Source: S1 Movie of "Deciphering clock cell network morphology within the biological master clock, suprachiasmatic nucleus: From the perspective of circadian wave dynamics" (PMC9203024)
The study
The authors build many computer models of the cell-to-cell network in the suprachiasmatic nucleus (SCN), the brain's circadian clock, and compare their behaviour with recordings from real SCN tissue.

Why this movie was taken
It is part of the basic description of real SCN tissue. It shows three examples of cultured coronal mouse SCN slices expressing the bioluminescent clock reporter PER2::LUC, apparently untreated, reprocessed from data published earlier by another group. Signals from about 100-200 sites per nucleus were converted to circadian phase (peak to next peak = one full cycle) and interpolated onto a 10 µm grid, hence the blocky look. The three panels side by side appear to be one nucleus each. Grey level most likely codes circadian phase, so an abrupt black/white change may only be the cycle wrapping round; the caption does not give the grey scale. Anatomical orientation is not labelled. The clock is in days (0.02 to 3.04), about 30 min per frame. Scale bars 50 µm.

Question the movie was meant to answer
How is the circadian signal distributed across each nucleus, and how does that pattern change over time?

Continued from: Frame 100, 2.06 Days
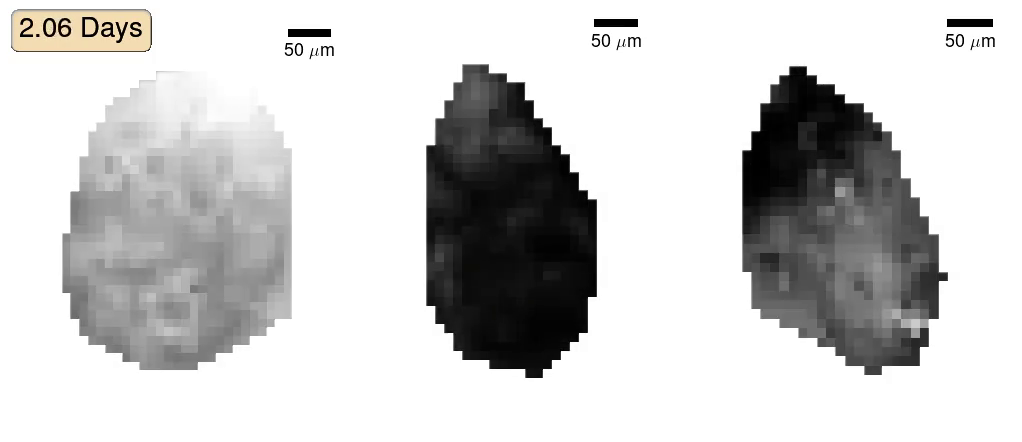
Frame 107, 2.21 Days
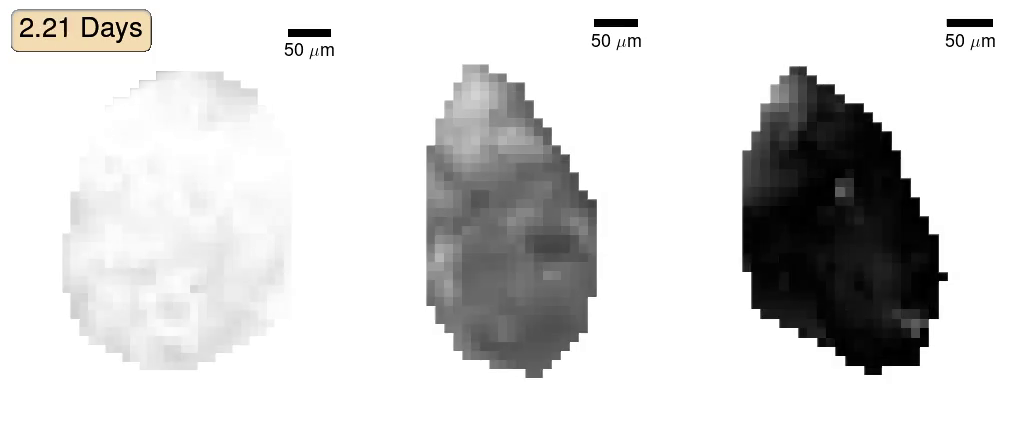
Local clocks keep their staggered order through another turn. In the first nucleus, the bulk reaches near-white while the advanced pole is already greying faintly, so its lead probably persists although offsets are compressed here.

In the middle nucleus, nearly the whole sheet leaves black, and the bulk reaches roughly the tapered pole's shade of 2.5 h ago, the same lag as a day earlier. One interior patch toward a flank stays darkest and lightens about 1 h after its neighbours. It is probably the laggard inferred at 2.06, and its delay is now explicit.

In the third, the pole tip begins lightening at about 2.12 and the adjoining flank by 2.17, while the bulk is only reaching black. The lateral laggards keep darkening, but a central site fades much less over the same 3.6 h. It could have a longer local cycle and be slipping relative to the tissue, which would qualify the picture of fixed offsets, or its peak timing could be poorly estimated. Whether it rejoins its neighbours should help decide.

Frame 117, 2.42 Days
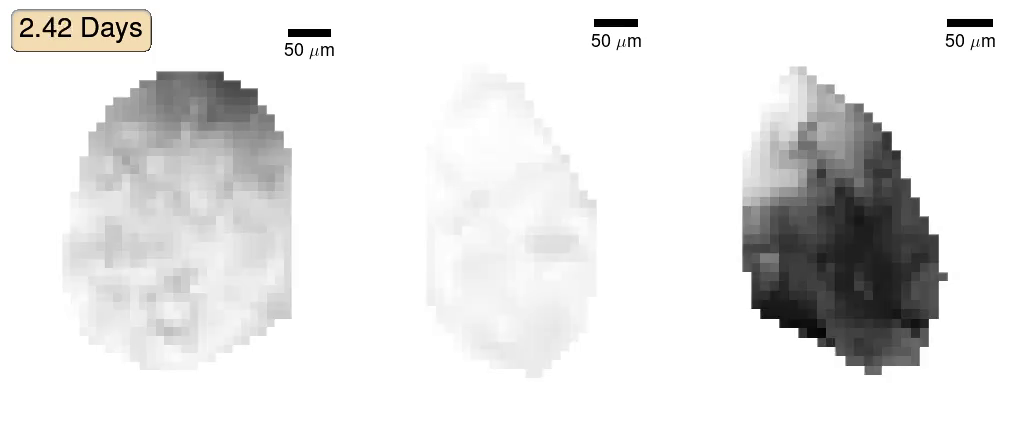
Coupled clocks carry their regional order through a third pass, and the middle nucleus is again near-white, as at 0.42 and 1.42, suggesting a period close to 24 h. Its tapered pole whitens first and the bulk follows. The flank patch that lightened late remains the greyest spot, so it keeps its delay.

In the first nucleus, the bulk reaches white around 2.27, about 26 h after its previous white turn, by which time the advanced pole is already greying. The bulk's pale grey now resembles the pole's shade roughly 3–4 h ago, consistent with the earlier lead. The small leader near the opposite pole greys ahead of its neighbours again.

In the third, the pole and flank lighten while the central site I suspected of slipping darkens past its neighbours' shade at about 2.31. This is a crossing, not a return to step: the site is still heading for its dark turn as the tissue around it begins to lighten. The lower lateral site that was pale at 2.21 is now a dark spot, still late. Cells along the lower flank are also among the darkest. They were late a day and a half or so ago, near average at the last peak, and now lag again, so local delays vary from cycle to cycle.

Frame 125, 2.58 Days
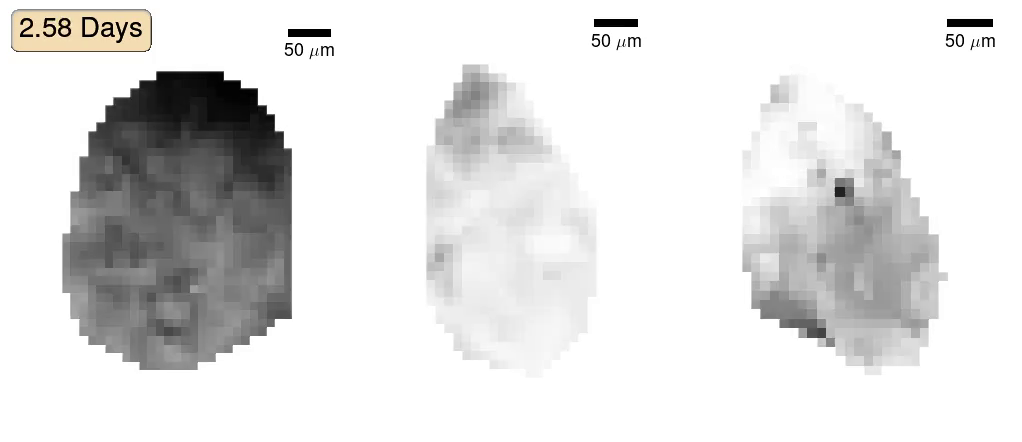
Most regions keep their offsets through this turn, but one central site in the third nucleus now stands apart from its neighbours. It is nearly black while the surrounding tissue lightens, leaving it roughly 4 h or more behind. It is the site I suspected of slipping at 2.21, and it reached its dark turn only about 2.50. A longer local period could explain it, as could a missed or poorly timed peak. Around it, the order holds: the leader inside the pole greys again, as at 1.58, and the lower-flank laggards remain dark. The pole reaches white slightly less than 24 h after its last peak, so it is if anything gaining on the bulk.

In the middle nucleus, cells at the tapered pole pass white and grey first, from about 2.48. The delayed flank patch, the greyest spot at 2.42, is now among the whitest. It was late at the previous peak as well, which makes it a better-supported laggard.

The first nucleus darkens in parallel: its pole is black, and the bulk nears that pole's shade of nearly 4 h ago.

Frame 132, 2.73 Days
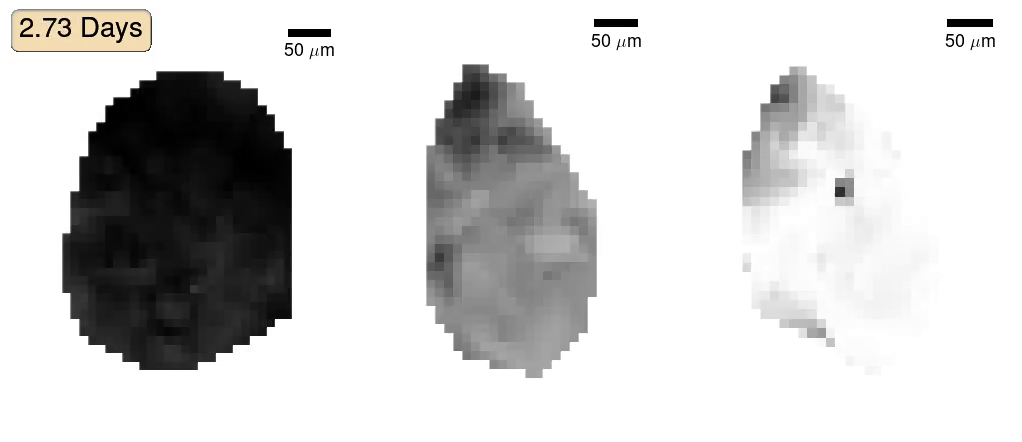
The coupled clocks keep their staggered order, except for one central site in the third nucleus that is drawn as moving unusually slowly. It took about 19 h to go from white to its dark turn near 2.50, against about 12 h around it, and has lightened only slightly since, while the neighbouring tissue reaches white. It has not stopped: this is about the pace expected if its cycle stretched to roughly 40 h. A real clock would hardly slow that much among normal neighbours, so a missed PER2 peak, which would make two cycles look like one, seems likeliest; a weak or failing rhythm is possible. The lower-flank laggards, by contrast, lighten normally while still trailing.

Elsewhere in that nucleus, the pole's local leader darkens first, then the adjoining flank greys. In the middle nucleus, the sheet darkens in parallel: the bulk nears the tapered pole's shade of roughly 3 h ago, the flank strip leads, and the delayed patch remains palest. The first nucleus reaches near-black, hiding its offsets as it did at 1.77.

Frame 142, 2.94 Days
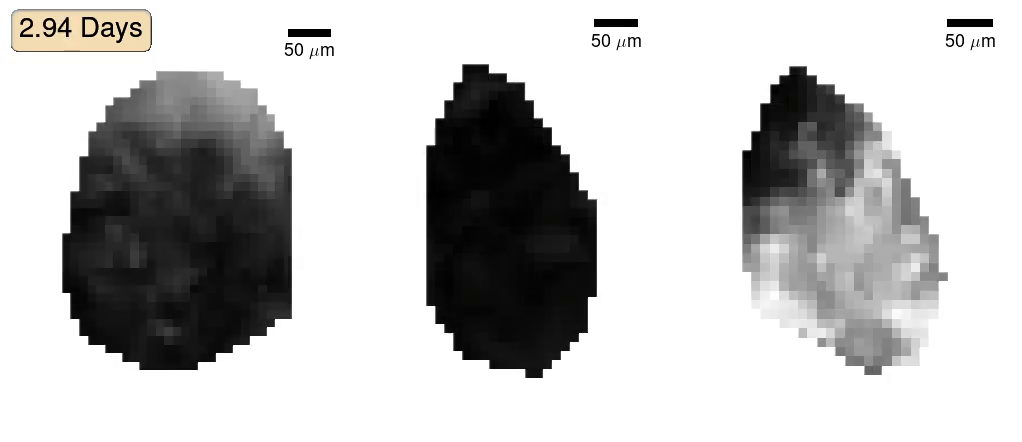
The coupled clocks keep their regional order through a third dark turn. In the first nucleus, the advanced pole is visibly leaving black by about 2.77. The bulk turns only around 2.8–2.85 and now resembles the pole's shade of 3–4 h ago, preserving its lead. The small leader near the opposite pole also lightens ahead of its neighbours. Both pole and bulk turn about 26 h after their previous dark turn, as in the cycle before, so this nucleus runs steadily slower than the other two.

The middle nucleus converges on black, with the delayed flank patch darkening last.

In the third, cells at the tapered pole and adjoining flank reach black, and the lateral margin again greys before the centre. The lower-flank laggards, grey at 2.73, are now among the whitest, so they are delayed but running. The central site keeps lightening slowly as its neighbours darken to meet it. Their matching shades need not mean restored synchrony, and a missed peak remains likeliest.

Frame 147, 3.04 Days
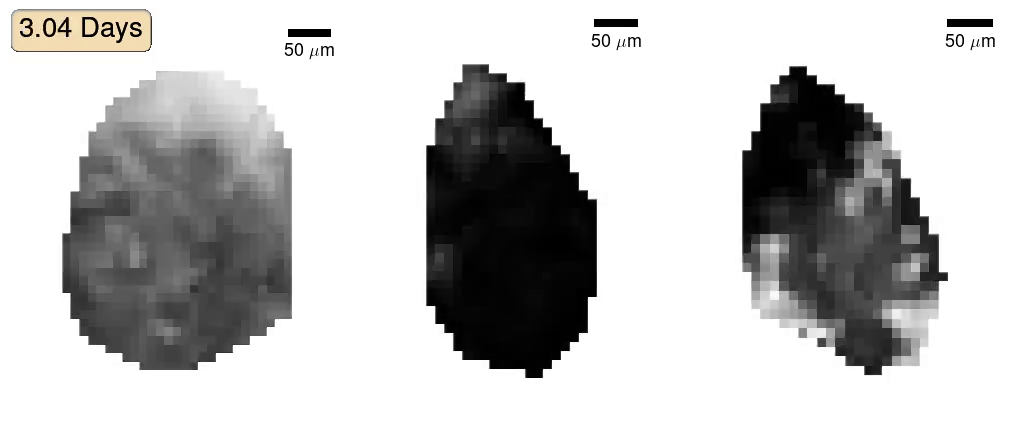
The recording ends with the nuclei still in their regional order but no longer aligned with one another as they were. The middle nucleus closely repeats 1.06 and 2.06: cells at the tapered pole leave black at about 2.98, against about 2.00 a day earlier, followed by a spot on the leading flank, so its period is close to 24 h. The first has fallen steadily behind. Its bulk was near-white at 1.06, light grey at 2.06 and is only mid-grey now, matching its state about 26 h ago. Its advanced pole nears white while the bulk, still greyer than the pole was 2.4 h ago, lightens in parallel with its fine mosaic.

The third darkens from its pole, and the lateral margin is nearly black before the centre. The lower-flank and scattered lateral laggards remain palest, in a pattern that only partly repeats those of the earlier cycles. The anomalous central site is a mid-grey and still lightening among neighbours of mixed shades, so its fate stays unresolved.

Each nucleus therefore shows its own lasting regional phase gradient, with a finer mosaic of leaders and laggards that is less constant. Stable coupling probably maintains the gradient, but three untreated cycles cannot exclude closely matched periods.

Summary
Each nucleus is a sheet of clock neurons. From other work, CLOCK–BMAL1 drives *Per* and *Cry*, whose proteins then repress that drive in a roughly 24 h loop, while VIP, AVP and other signals couple the cells (PMC8081951). PER2::LUC timing reports where each site is in this loop.

White probably marks the PER2 peak and black the opposite phase. All nuclei start uniformly white at 0.00, and each site then runs through one hurried, apparent cycle before its first measured peak, near 0.1 days in the first nucleus, 0.45 in the middle and 0.7 in the third. These early cycles are probably a partial cycle drawn as a whole one, so they show when cells first peaked, not how fast they ran. After that the middle and third nuclei cycle at about 24 h, but the first takes about 26 h, being black near 0.62, 1.72 and 2.80.

Within each nucleus, the same pole leads each time. The bulk follows by roughly 3.5–4 h in the first and 2–2.5 h in the middle. In the third, the pole leads the typical site by about 3, 4 and then 5 h, so its offset widens somewhat, and the slowest sites trail the pole by more than 4 h. Stable coupling probably maintains this order, but closely matched periods could preserve it over three cycles.

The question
Phase is spread unevenly across each nucleus: an advanced pole, a later bulk, and small leading or lagging sites within them. The whole pattern advances about once a day with its regional order intact, so a wave of phase recurs over a lasting gradient. The finer mosaic recurs only in part, least in the third nucleus. The gradient is clear at 1.42 in the first and third nuclei and at 2.21 in the middle one. Its recurrence shows in the first nucleus at 1.96 and 3.04, one 26 h cycle apart. Uniform frames, such as the first nucleus at 0.58, mainly reflect compressed grey contrast.

The movie answers partly: regional order and recurrence are clear, but anatomical direction and cause are not. Phase is interpolated between peaks, so each site gives only about three independent timings.

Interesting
Small laggard clusters in the third nucleus trail close neighbours by hours, but not the same ones each time (0.58, 1.58, 2.58). The lower flank was about 3.5 h late at the first peak, near average at the second and 2 h late at the third, while the centre was late every time. Cells with weaker coupling or longer periods could do this, as could noisy peak times; contrast reversing around a single peak cannot tell them apart. I am fairly confident of the late centre, less so of individual clusters. Raw traces, and single-cell imaging before and after reversible TTX, would show whether their intrinsic periods differ.

One central site in the third nucleus fell behind after 2.06, turned dark only near 2.50 and was still lightening slowly at 3.04, as if its cycle lasted about 40 h. A missed peak, making two cycles look like one, is likelier than a clock slipping free; confidence is moderate. The raw bioluminescence trace and a longer recording would decide.

The first nucleus runs about 2 h per cycle slower than the others, although it keeps its own order. Animal, slice level or culture conditions could set this; I am confident of the difference, not of its cause. The nuclei also differ in form: the middle one is fairly smooth, whereas the third is a patchwork with a late centre. Mapping AVP and VIP in the same slices, from several animals and levels, would test whether wiring or slice level explains either difference.

